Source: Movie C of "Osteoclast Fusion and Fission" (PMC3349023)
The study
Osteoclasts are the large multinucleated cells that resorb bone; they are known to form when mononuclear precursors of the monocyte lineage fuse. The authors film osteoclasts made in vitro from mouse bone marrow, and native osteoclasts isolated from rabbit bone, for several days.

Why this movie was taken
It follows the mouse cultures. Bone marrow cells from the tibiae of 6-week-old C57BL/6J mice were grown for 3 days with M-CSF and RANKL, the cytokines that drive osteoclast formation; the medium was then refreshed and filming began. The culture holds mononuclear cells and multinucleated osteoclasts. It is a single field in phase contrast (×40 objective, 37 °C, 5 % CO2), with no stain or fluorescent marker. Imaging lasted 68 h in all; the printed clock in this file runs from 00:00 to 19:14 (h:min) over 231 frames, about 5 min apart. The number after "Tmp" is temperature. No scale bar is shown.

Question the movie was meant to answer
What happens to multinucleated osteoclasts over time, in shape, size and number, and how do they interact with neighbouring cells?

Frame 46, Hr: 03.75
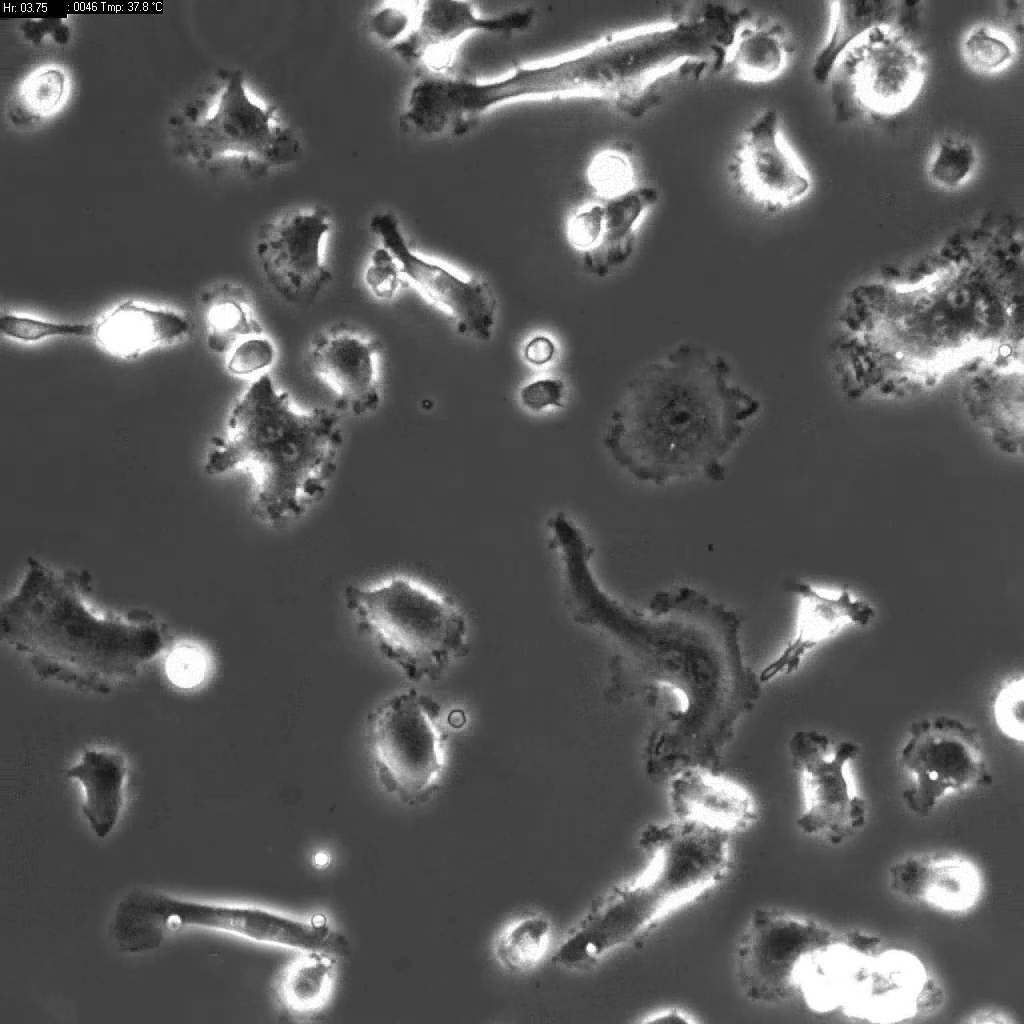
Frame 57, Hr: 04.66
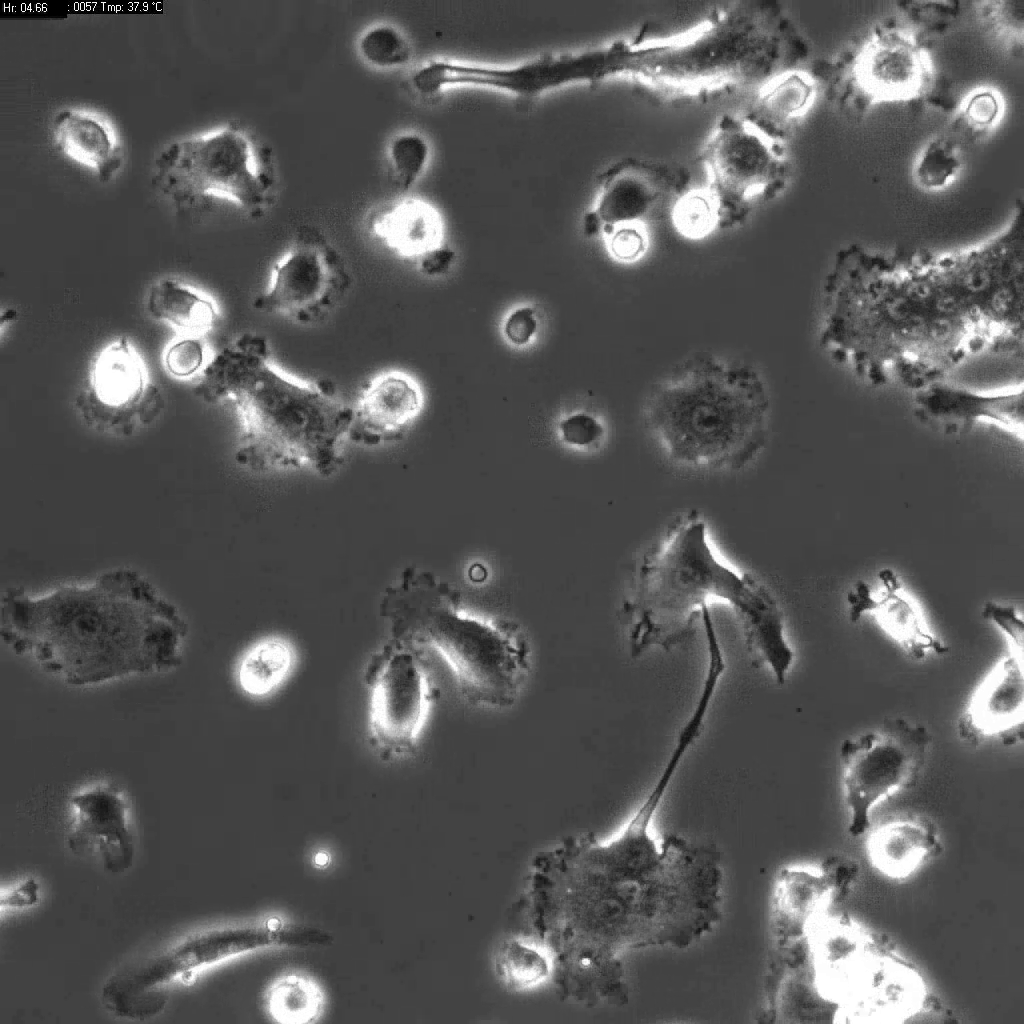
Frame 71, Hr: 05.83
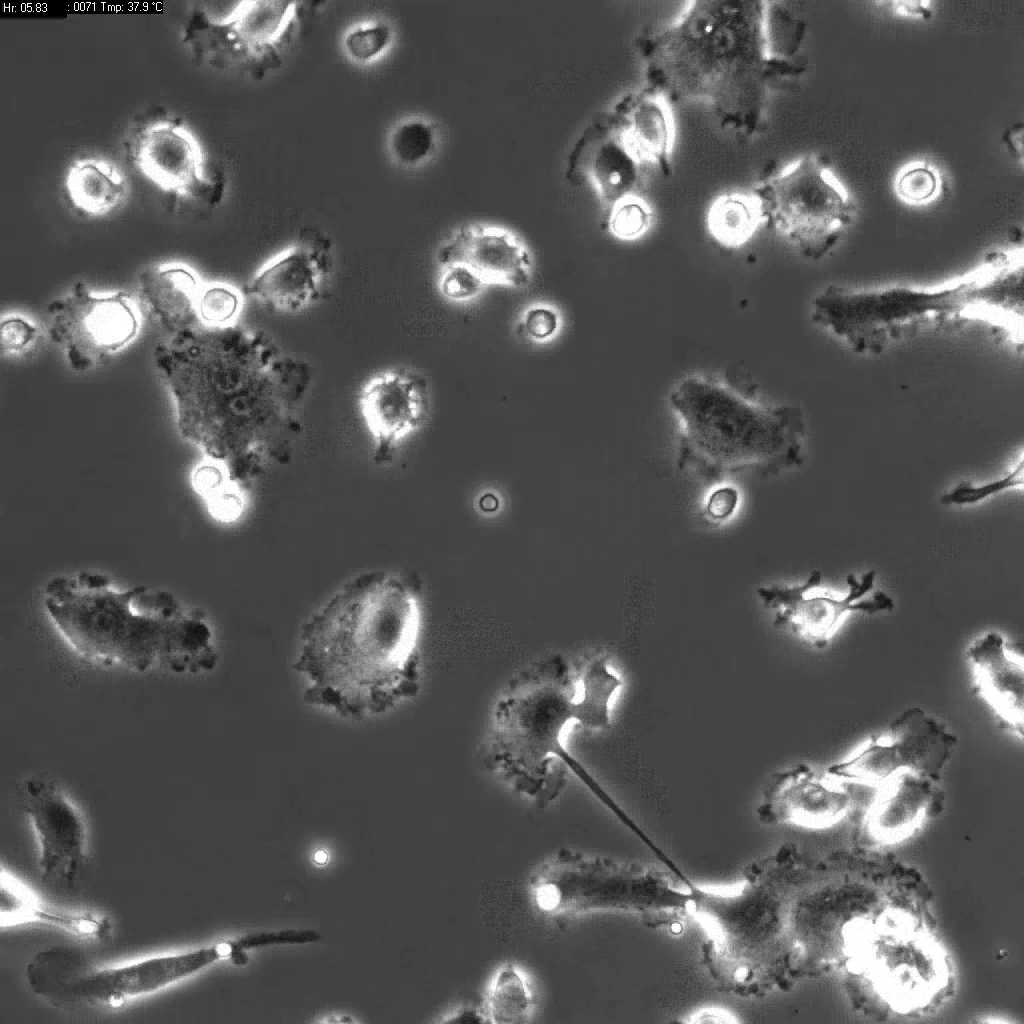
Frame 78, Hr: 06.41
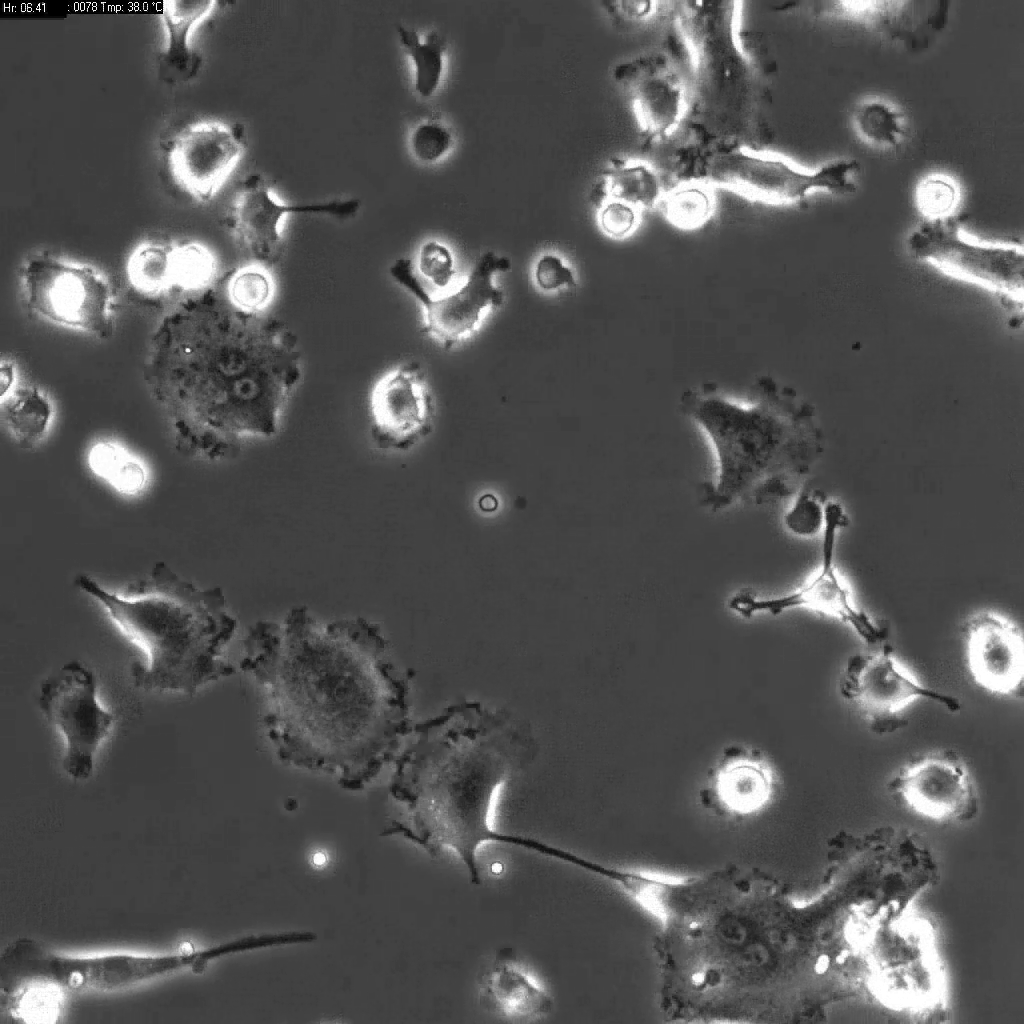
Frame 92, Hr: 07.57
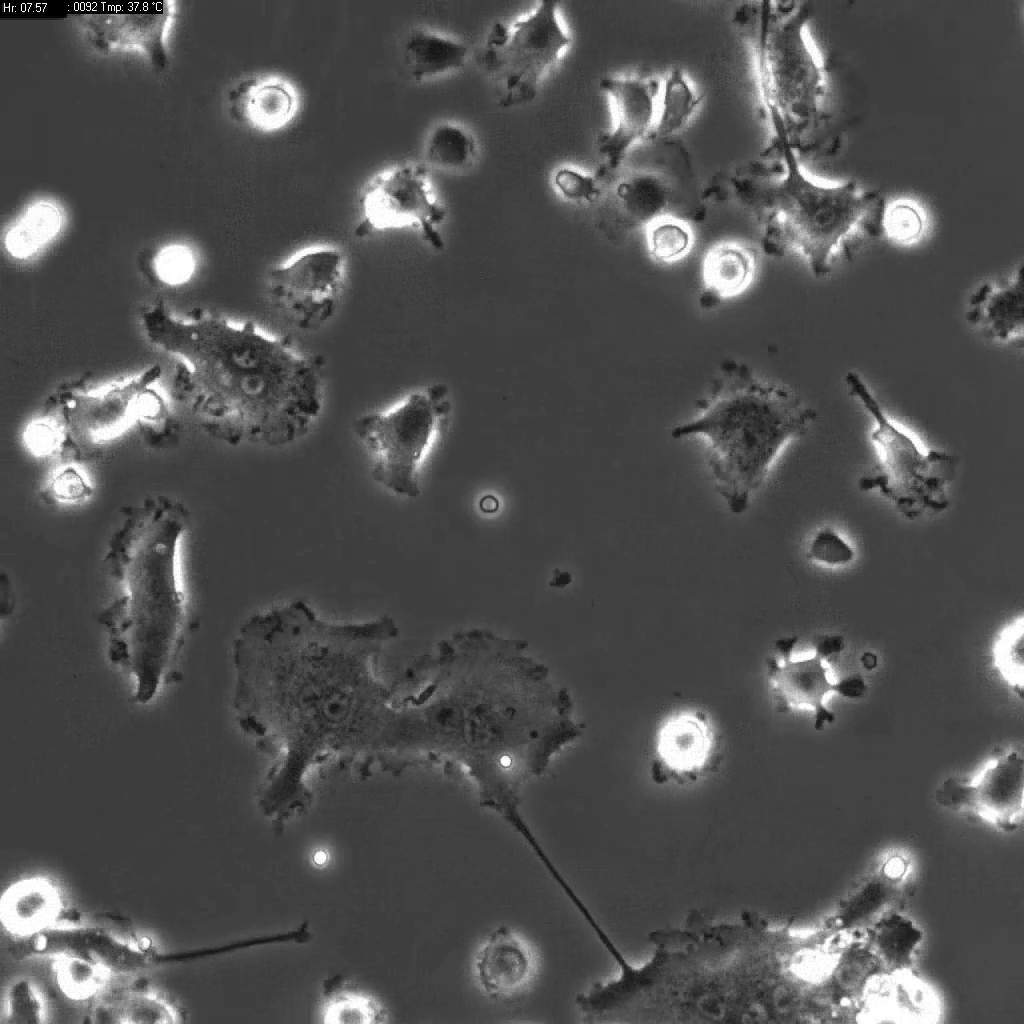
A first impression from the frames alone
A newly made junction is pulled into a tether lasting hours, then breaks, with the osteoclast keeping its own nuclei. Seen: a small rounded cell presses on the osteoclast's lower margin and its halo is gone by frame 53. The junction narrows at once and persists as a strand through frame 93, but is gone by frame 99. The osteoclast's own pair of nuclei appears to stay above the strand. Inference: the separation may be a fusion intermediate coming undone, or a nucleated cell joining and leaving, rather than an osteoclast dividing its nuclei. The background describes only fusion. If the cytoplasms were continuous, this would be a fusion-then-scission cycle that hands material to other cells without net fusion. Adhesion with overlap remains possible.

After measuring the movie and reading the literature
A cell joins an osteoclast, then pulls away
In one traced event, a small cell appeared to join a two-nucleus bone-resorbing cell, was drawn out on a thin thread, merged with a different cell, and the thread snapped about four hours later with the first cell still holding two nuclei; whether the two cells had truly fused could not be tested.

Osteoclasts grow by fusing, and the source paper's claim is that they also split: compartments move apart on a thin tube that breaks. In the movie offered as an example, one such strand has a different beginning.

A round, haloed cell lies below a two-nucleus osteoclast and is separate from it through frame 47. At 48 the halo between them is gone. By 49-51 the link is a neck, and from 53 a thin strand, which breaks between 95 and 96, about 3.9 h after joining. Meanwhile the newcomer merges with a two-nucleus cell below, where a probable third nucleus appears at 57. Two nuclei resembling the osteoclast's own are above the strand at 88-98, though they could not be followed through 52-80. In this one event the departing body came from outside, so simple fission is unlikely.

Whether the two cells had fused is untested and cannot be tested here. The movie has no dye or membrane label. A measure of how dark the bridge is fell sharply at joining, but a neighbour that merely touched and left gave overlapping values, and the measure rose again at 51-54. At 52 the newcomer shows a tapering process, as overlap would. I therefore rate adhesion with a tether (about 52%) above incomplete fusion and scission (about 35%).

How common is it? I followed six joinings in the main movie, chosen by eye and not exhaustively. Two of six ended in separation: this one and a top-of-field event (frames 72-97), whose nuclei could not be traced. Four were still joined when last checked: the newcomer with the lower cell, the lower cell with its right neighbour, and the osteoclast with two further partners. A stalked cell in Movie A also seems absorbed. Leaving is thus not the rule, and no rate is claimed. In the other movies the count is 0 of 2.

The paper reports strands, breaks and re-fusion and says a small mononuclear cell attended 98% of separations. At the main break the nearest free small cell was 36-53 px away in the frames before, though a visit between frames is possible; at the top strand other cells did touch. A review already notes metastable links and cells that detach, and in vivo work shows fission and re-fusion. What is left as new is modest: one traced case in which a compartment on a breaking strand did not originate from the osteoclast, a reason to trace origins before scoring fission.

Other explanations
- Adhesion or tether without fusion: about 52% (above).
- Incomplete fusion then scission: about 35% (above).
- True fission of the osteoclast, the paper's reading of such strands: about 10%. For: Movie C caption; nuclei not followed through 52-80. Against: the lower body was a separate cell before contact, and two like nuclei remain above.
- A daughter of the same osteoclast re-joining: about 2%. Against: separate in frames 1-47.
- Imaging artefact: about 1%. Against: visible by eye in 43 consecutive frames, absent in the next three.

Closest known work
- Nearest, PMC3349023 (source, opened): same strands, breaks and re-fusion. New here: one traced case where the part on the strand came from outside.
- PMC7554939 (opened by passages): review; mononuclear cells collide and detach, multinucleated cells form metastable connections, large cells separate into two. Most of the event under the adhesion reading is already covered by this.
- PMC7938889 (opened by passages): osteoclasts fission into osteomorphs that fuse again in vivo; there the daughters come from the osteoclast.
- PMC12558046 (opened by passages): nanotubes precede fusion, within 90 min; here the strand follows apparent joining and breaks.
- PMC6221100 and PMC8429379 (opened by search words): the passages returned did not describe fused partners separating.

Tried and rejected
- Bridge darkness as a test of fusion: touching-only and lasting-join controls overlap, so it cannot decide.
- Following the osteoclast nuclei through 52-80: failed; only resemblance before and after is left.
- Nuclear origin in the top event: not resolved.
- Directed flow of bulges along the strand: positions shift, but ends slide and frames are 5 min apart.
- Cutting of the main strand by a small cell: not seen. At the top, a small cell at 86 and a spread cell at 93-96 do meet the strand, as the paper describes.
- Spread area as a test of cytoplasm loss: not run; area is not volume.

